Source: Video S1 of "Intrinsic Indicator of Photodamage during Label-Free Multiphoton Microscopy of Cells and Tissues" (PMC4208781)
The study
The authors image unstained brain and other tissues with near-infrared picosecond lasers, and test what intense, repeated laser scanning does to cells and tissue, in vitro, ex vivo and in vivo.

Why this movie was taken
It is the in vivo test. The exposed brain cortex of a living, anaesthetised nude mouse (NMRI nu/nu) is viewed through a cranial window, dura removed, under a glass coverslip. The same area is scanned again and again; the scanning laser is also the treatment. No dye or label is used. Red is CARS, tuned to CH2 bonds and so showing lipids; green is endogenous two-photon excited fluorescence (500-550 nm); blue, if included, is second harmonic generation (ordered structures such as collagen). Overlap of red and green looks yellow. Single panel, showing cortical tissue with a blood vessel. About 5 min in total, 270 frames; no clock is printed. The field is about 81 x 204 µm (0.45 µm per pixel). Laser power for this movie is not stated.

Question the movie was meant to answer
Do the tissue's signals, and the vessel, change during repeated scanning of living cortex, and if so when and where?

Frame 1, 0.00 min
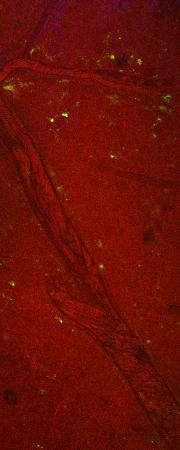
This is the superficial cortex of a living mouse, a dense felt of axons, dendrites and glial processes fed by blood vessels. Its membranes and any myelin are rich in CH2 bonds, so the neuropil gives a nearly continuous CARS signal. The few dark, rounded gaps a few micrometres across are probably lipid-poor cell bodies or nuclei.

A vessel roughly 11-13 µm wide between its walls crosses the tissue and is joined by a stubby side branch, and a capillary-sized vessel runs near its upper end. Red cells supply lipid contrast in the lumen. The streaked, mottled texture there fits cells moving during the scan, though one frame cannot prove flow or its direction.

Small granules scattered through the neuropil and beside the vessels carry both lipid and autofluorescence. They are probably lipofuscin-laden lysosomes in neurons, microglia or perivascular cells. Elsewhere autofluorescence is weak, and the faint second harmonic at the upper edge probably comes from pial collagen.

At the start the tissue looks intact: the neuropil is even, the vessel walls are continuous and the lumen is open. The experiment asks whether repeated picosecond pulses, absorbed by pigment, haemoglobin or the tissue itself, will alter this chemistry or the vessel, and whether any change begins at the granules, the blood or the neuropil.

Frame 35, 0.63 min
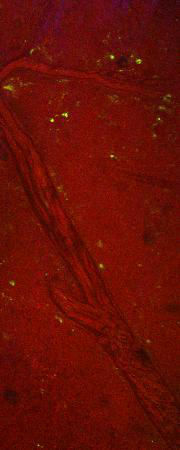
Blood is still flowing through the vessel, while one pigmented granule has already begun to respond to about 40 s of scanning. The lipid-bearing streaks in the lumen rearrange from one sampled moment to the next, while the walls and the neighbouring granules hold their places. This supports the earlier suggestion that the texture comes from moving red cells. The narrow upper vessel's contents vary too, so it is probably also perfused. Cells move too far between scans for the direction of flow to be read.

Above the junction the streaks run along the vessel axis, and the side branch carries its own curved set. Where the two join, the pattern becomes finer and more mottled, probably because cell paths and orientations differ there. The dark body at the wall below the junction stays put, so it is more likely a wall or perivascular cell than a passing blood cell.

The granule beside the dark cell body near the upper vessel brightens gradually in autofluorescence from about 0.35 min, by roughly a quarter at 0.63, while its lipid signal holds. New fluorescent products may be forming in it before its lipid changes. Other sampled granules stay within frame-to-frame variation and neuropil lipid signal falls only 1-2%, so any damage elsewhere remains below what these signals reveal.

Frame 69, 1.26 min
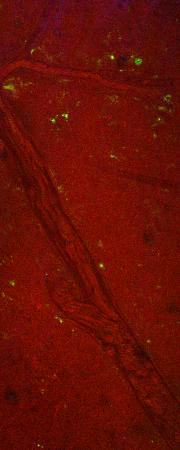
Photochemical change deepens in a few pigmented granules, while blood flow and the surrounding neuropil carry on as before. The granule beside the dark cell body near the upper vessel now loses lipid signal as its autofluorescence keeps rising, and by 1.26 min it looks like a small ring that is mostly autofluorescent. The close pair below that vessel follows only part of this course: its lipid signal falls by about a tenth, but its autofluorescence does not rise. The lone granule deeper in the neuropil has barely changed.

The granule against the main vessel wall also holds its mixed signal, so a general drift in focus is an unlikely cause. Absorbing pigment, probably lipofuscin, may be heating or oxidising its own lipid and forming new fluorescent products. In the first granule fluorescence rose before lipid contrast fell, which fits products building up before the lipid store is broken down or dispersed. Slight local movement could still contribute.

Lumen streaks keep rearranging in the main vessel and side branch between continuous walls, so the vessel remains perfused, without visible leakage or lasting blockage.

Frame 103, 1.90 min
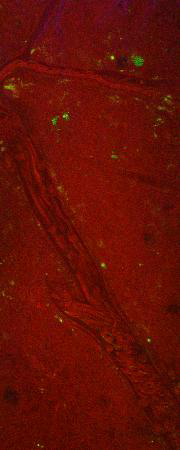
Flow in the upper main vessel falters for the first time, while photodamage spreads beyond the pigmented granules where it began. From about 1.45 to 1.7 min its axial streaks give way to round, unsmeared profiles, and successive scans resemble each other more, as expected of slower red cells. Streaks then return. One round body at the wall near the vessel's upper end stays in place from 1.47 min onward, so it is probably an adherent blood cell, perhaps a leukocyte on irritated endothelium. The side branch keeps its changing streaks.

The ring beside the dark cell body fills in early in this interval and widens into a speckled autofluorescent patch about 5 µm across, with little lipid contrast left. New fluorophores probably now form in the surrounding cytoplasm, or damaged pigment is dispersing into it. If those products absorb the laser too, the injury could feed itself. One member of the pair turns irregular and mostly autofluorescent, and the lone granule is now a diffuse patch. The granule against the main vessel wall stays compact and mixed, so susceptibility differs locally.

Small bodies with both lipid and autofluorescence become distinct outside the upper main vessel from about 1.6 min. They may be leaked blood cells or perivascular pigment.

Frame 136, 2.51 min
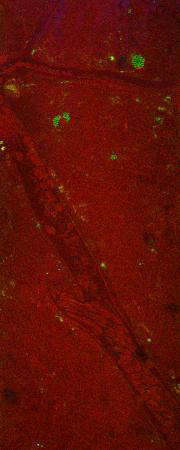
Blood cells accumulate on the wall of the upper main vessel and its flow slows again, while photodamage keeps spreading. The round body at the upper end still holds its place. A second settles along the same wall from about 2.0 min and a third on the opposite wall from about 2.2 min, each about 4-6 µm across, and all three remain while streaks change around them. Firm adhesion is therefore likely, perhaps of leukocytes on irritated endothelium. In the last few scans round profiles crowd the lumen in place of axial streaks, so red cells are probably moving much more slowly. The side branch stays streaked and its pattern still varies. The narrow upper vessel loses its lipid-bright core in the last frame, perhaps a passing plasma gap.

The patch beside the dark cell body widens gradually to about 6 µm. The pair below that vessel enlarges into speckled bodies, and the deeper lone granule follows, now mostly autofluorescent. This repeated course supports local photochemistry over tissue movement. The granule at the main vessel wall remains compact and mixed.

Neuropil flanking the upper main vessel has lost about a tenth of its initial lipid signal, but tissue farther away only a few percent. Swelling, altered membranes or weaker focusing could explain this.

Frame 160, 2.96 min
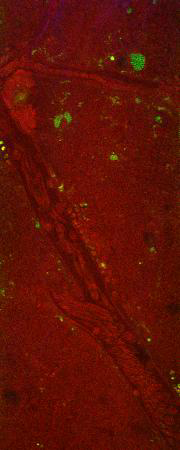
The upper main vessel has probably bled at two places. At 2.55-2.58 min, while round cells still crowd its lumen, lipid-rich material fills a strip about 35-40 µm long just outside the wall opposite the side branch. It arrives within about three scans and stays outside the wall line while neighbouring granules hold still, which fits red cells escaping. By 2.96 min it resolves into small round bodies, with autofluorescence beginning to rise.

The second bleed begins near the upper junction. Round profiles gather around the autofluorescent patch there from about 2.73 min and cover about 60 µm² by 2.94. One scan later a fairly uniform mass about 18 by 30 µm surrounds the patch, so the wall probably gave way abruptly. A focus shift exposing a hidden vessel segment, or a clot within one, remains possible. The cause is probably laser injury to endothelium, perhaps through absorbing pigment or haemoglobin.

Long, wavy axial strands return in the upper vessel from about 2.7 min, so its slowing was temporary. At least one round body still holds its place at the wall, which keeps firm adhesion likely. The narrow upper vessel regains its lipid core, so it probably remains perfused. The autofluorescent pair keeps enlarging, and the large patch reaches about 7 µm.

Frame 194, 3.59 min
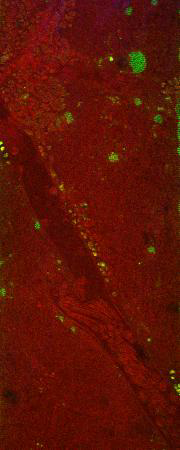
The bleed has spread, and the upper main vessel has lost its red cells. The lipid-rich mass beside the junction doubles in area within about 4 s, reaching roughly 570 µm² and the autofluorescent pair by 3.03 min, and then barely grows. Blood appears beyond the narrow vessel, near the pial collagen, in the same few seconds. Such fast filling followed by arrest resembles laser-ruptured cortical arterioles in other work, where most of the red-cell core formed within 3 s and clotting limited the bleed (PMC3197572). Crossing these tissue boundaries makes a hidden vessel segment unlikely. From 3.38 min the mass breaks into a mosaic of small profiles with less lipid signal and more autofluorescence, probably stagnant red cells being photochemically altered.

Upper-vessel streaks persist until about 3.27 min, become sparse rounded profiles by 3.38, and leave a nearly cell-free lumen by 3.59. Plasma probably remains while cells escape through the leak or are blocked upstream. The side branch and lower vessel keep changing streaks, so flow probably continues there. The narrow upper vessel loses its outline, perhaps covered or compressed by blood.

The round bodies in the earlier strip of leaked material lose lipid signal and brighten in autofluorescence, forming a row of granules along the wall. They are therefore probably trapped red cells. The large patch reaches about 7 by 10 µm.

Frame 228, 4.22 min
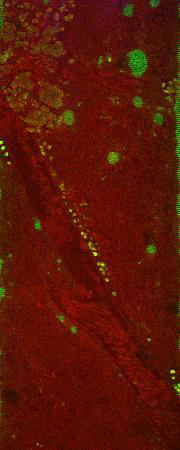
Red cells return to the upper main vessel, but its middle then narrows and flow fails again. Sparse cells appear by 3.70 min, and from about 3.75 to 3.90 axial strands run through most of the lumen, so flow is restored for a time. From about 4.0 min the middle of the vessel, beside a small autofluorescent patch on its wall, loses its dark plasma. By 4.14-4.22 a stretch about 10-15 µm long looks as lipid-dense as neuropil and separates two plasma-filled segments holding a few bodies. Packed cells, a clot, a local constriction or swelling could produce this; bending out of the focal plane is also possible. A lipid-rich group persists at the junction, either adherent or trapped in an eddy, while the side branch still streams.

The escaped blood consolidates as its autofluorescence rises. Near the leak, the mosaic splits between 3.79 and 4.01 min into clumps about 10-18 µm across, with smaller clusters nearer the pial collagen. Stagnant red cells are probably sticking together and contracting through heating or clotting, though fibrin is invisible here. Haemoglobin absorbs two-photon light strongly (PMC5430894), so its alteration could supply new fluorophores.

The row of granules along the wall steadily brightens, the large patch elongates to about 8 by 12 µm, and the uncovered member of the pair rounds up.

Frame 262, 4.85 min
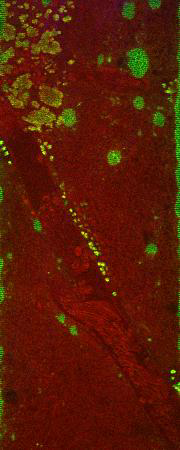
Flow through the upper main vessel is nearly stopped at a blocked or collapsed middle segment, while blood still moves through the side branch and lower vessel. The lipid-dense stretch persists and lengthens to about 20 µm or more by 4.85 min. Upstream, the plasma column ends bluntly, with lipid-bright material lining its end from about 4.4 min. Downstream, plasma is joined from about 4.5 min by round, unsmeared red cells that gather mid-vessel and above the junction. Their positions still change, so plasma probably drifts or eddies, perhaps fed from the side branch. One body stays against the granule-lined wall until about 4.54 and is gone by 4.65, suggesting temporary adhesion. A plug and a squeezed lumen cannot be told apart here.

The escaped blood brightens by about half in autofluorescence, and its clumps gain sharper edges and clearer gaps. This supports continuing photochemistry and compaction, with no sign of a fresh bleed.

Lipid-bright material appears near the narrow upper vessel from about 4.63 min, but about 5 µm from its former path toward the collagen. It could be that vessel displaced and refilled, or spreading blood. Wall granules brighten further, and the large patch keeps growing, to about 9 by 13 µm.

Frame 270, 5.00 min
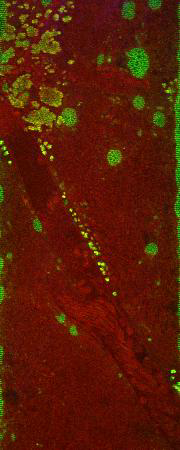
Blood in the upper main vessel is now close to standstill, while the side branch still feeds the lower vessel. The round red cells gathered mid-vessel and above the junction stay in nearly the same places over these 9 s, shifting and fading only slightly. The plasma drift suggested last time must therefore be very weak here, and the cells may be loosely aggregated or trapped above the junction. The lipid-dense middle segment still separates them from the blunt plasma column upstream. It is the likeliest site of the obstruction, whether a plug, a constriction or compression.

Side-branch streaks still rearrange between successive scans and curve into the lower vessel, so the injury has not stopped flow throughout. The lipid-bright material near the former narrow vessel fluctuates, which may mean moving cells there.

Even in these seconds the escaped blood gains about a tenth in autofluorescence, and the large patch brightens slightly, so the photochemistry has not reached a plateau. Neuropil has kept most of its lipid signal but is 10-20% dimmer than at the start. Strong damage remains concentrated at pigmented spots, the vessel and escaped blood, probably where absorption is strongest, and along the lateral margins of the scanned field.

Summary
Cortical neuropil, dense with membrane lipid, surrounds vessels whose red cells give moving lipid contrast. One pigmented granule, probably lipofuscin, gained autofluorescence from about 0.35 min and then lost lipid signal. It and its neighbours grew into speckled autofluorescent patches, the largest about 9 by 13 µm by 4.85 min.

Flow in the upper main vessel first slowed at about 1.45-1.7 min, and round bodies, probably blood cells, then stuck to its wall for a minute or more. Blood probably escaped twice: along one wall at 2.55-2.58 min, and beside the upper junction from 2.73, with an abrupt expansion at 2.96. Both collections later brightened in autofluorescence, and the larger broke into clumps.

The upper vessel emptied of red cells by 3.59 min and streamed again at 3.75-3.90. From about 4.0 min its middle was interrupted by lipid-dense material, and it had nearly stalled by 5.00. Flow persisted between side branch and lower vessel, although its direction was never resolved.

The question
Yes: both the tissue signals and the vessel changed. The movie answers when and where clearly, but cause only partly. Compared with 0.00 min, a granule changes before 0.63 min, flow falters by 1.5, leakage is visible by 2.6, and the lumen is interrupted by 4.2. Strong damage is focal, favouring pigmented spots, blood and vessel wall, but most neuropil also loses 10-20% of its lipid signal, earliest beside the upper vessel. Gradual growth under scanning supports cumulative laser injury. In the companion movie, a cortical cryosection also becomes autofluorescent during scanning, so such brightening does not require living cells or flowing blood. There is no unscanned control, power is unstated and rupture itself is not seen. Permeability, cell death and any injury without a lipid or fluorescence change remain untested.

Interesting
1. The granules lining one wall of the upper vessel arise almost entirely within the strip of material that leaked at 2.55 min. They are probably trapped red cells turning fluorescent, though perivascular macrophages or mural cells could contribute. Labelled red cells and cell-type reporter mice could decide.

2. Autofluorescent patches become rounded, speckled bodies, and some arise where no bright granule was visible at the start. Absorbing products may drive their own spread, or whole cells may be filling with altered material. Growth is certain; feedback is a guess. Stopping the scan midway, varying power and recording emission spectra and cell-death dyes would test it.

3. Autofluorescence builds along both lateral borders of the scanned field, from about 1.6 and 2.0 min. In the companion cryosection it also starts at both borders, after about 3 min, and then spreads inward to fill the neuropil. This makes a dose threshold in ordinary neuropil likely, with more exposure where the beam turns, over a mere detection edge effect. Reimaging a larger field at low power would show whether the stripes persist in the tissue.

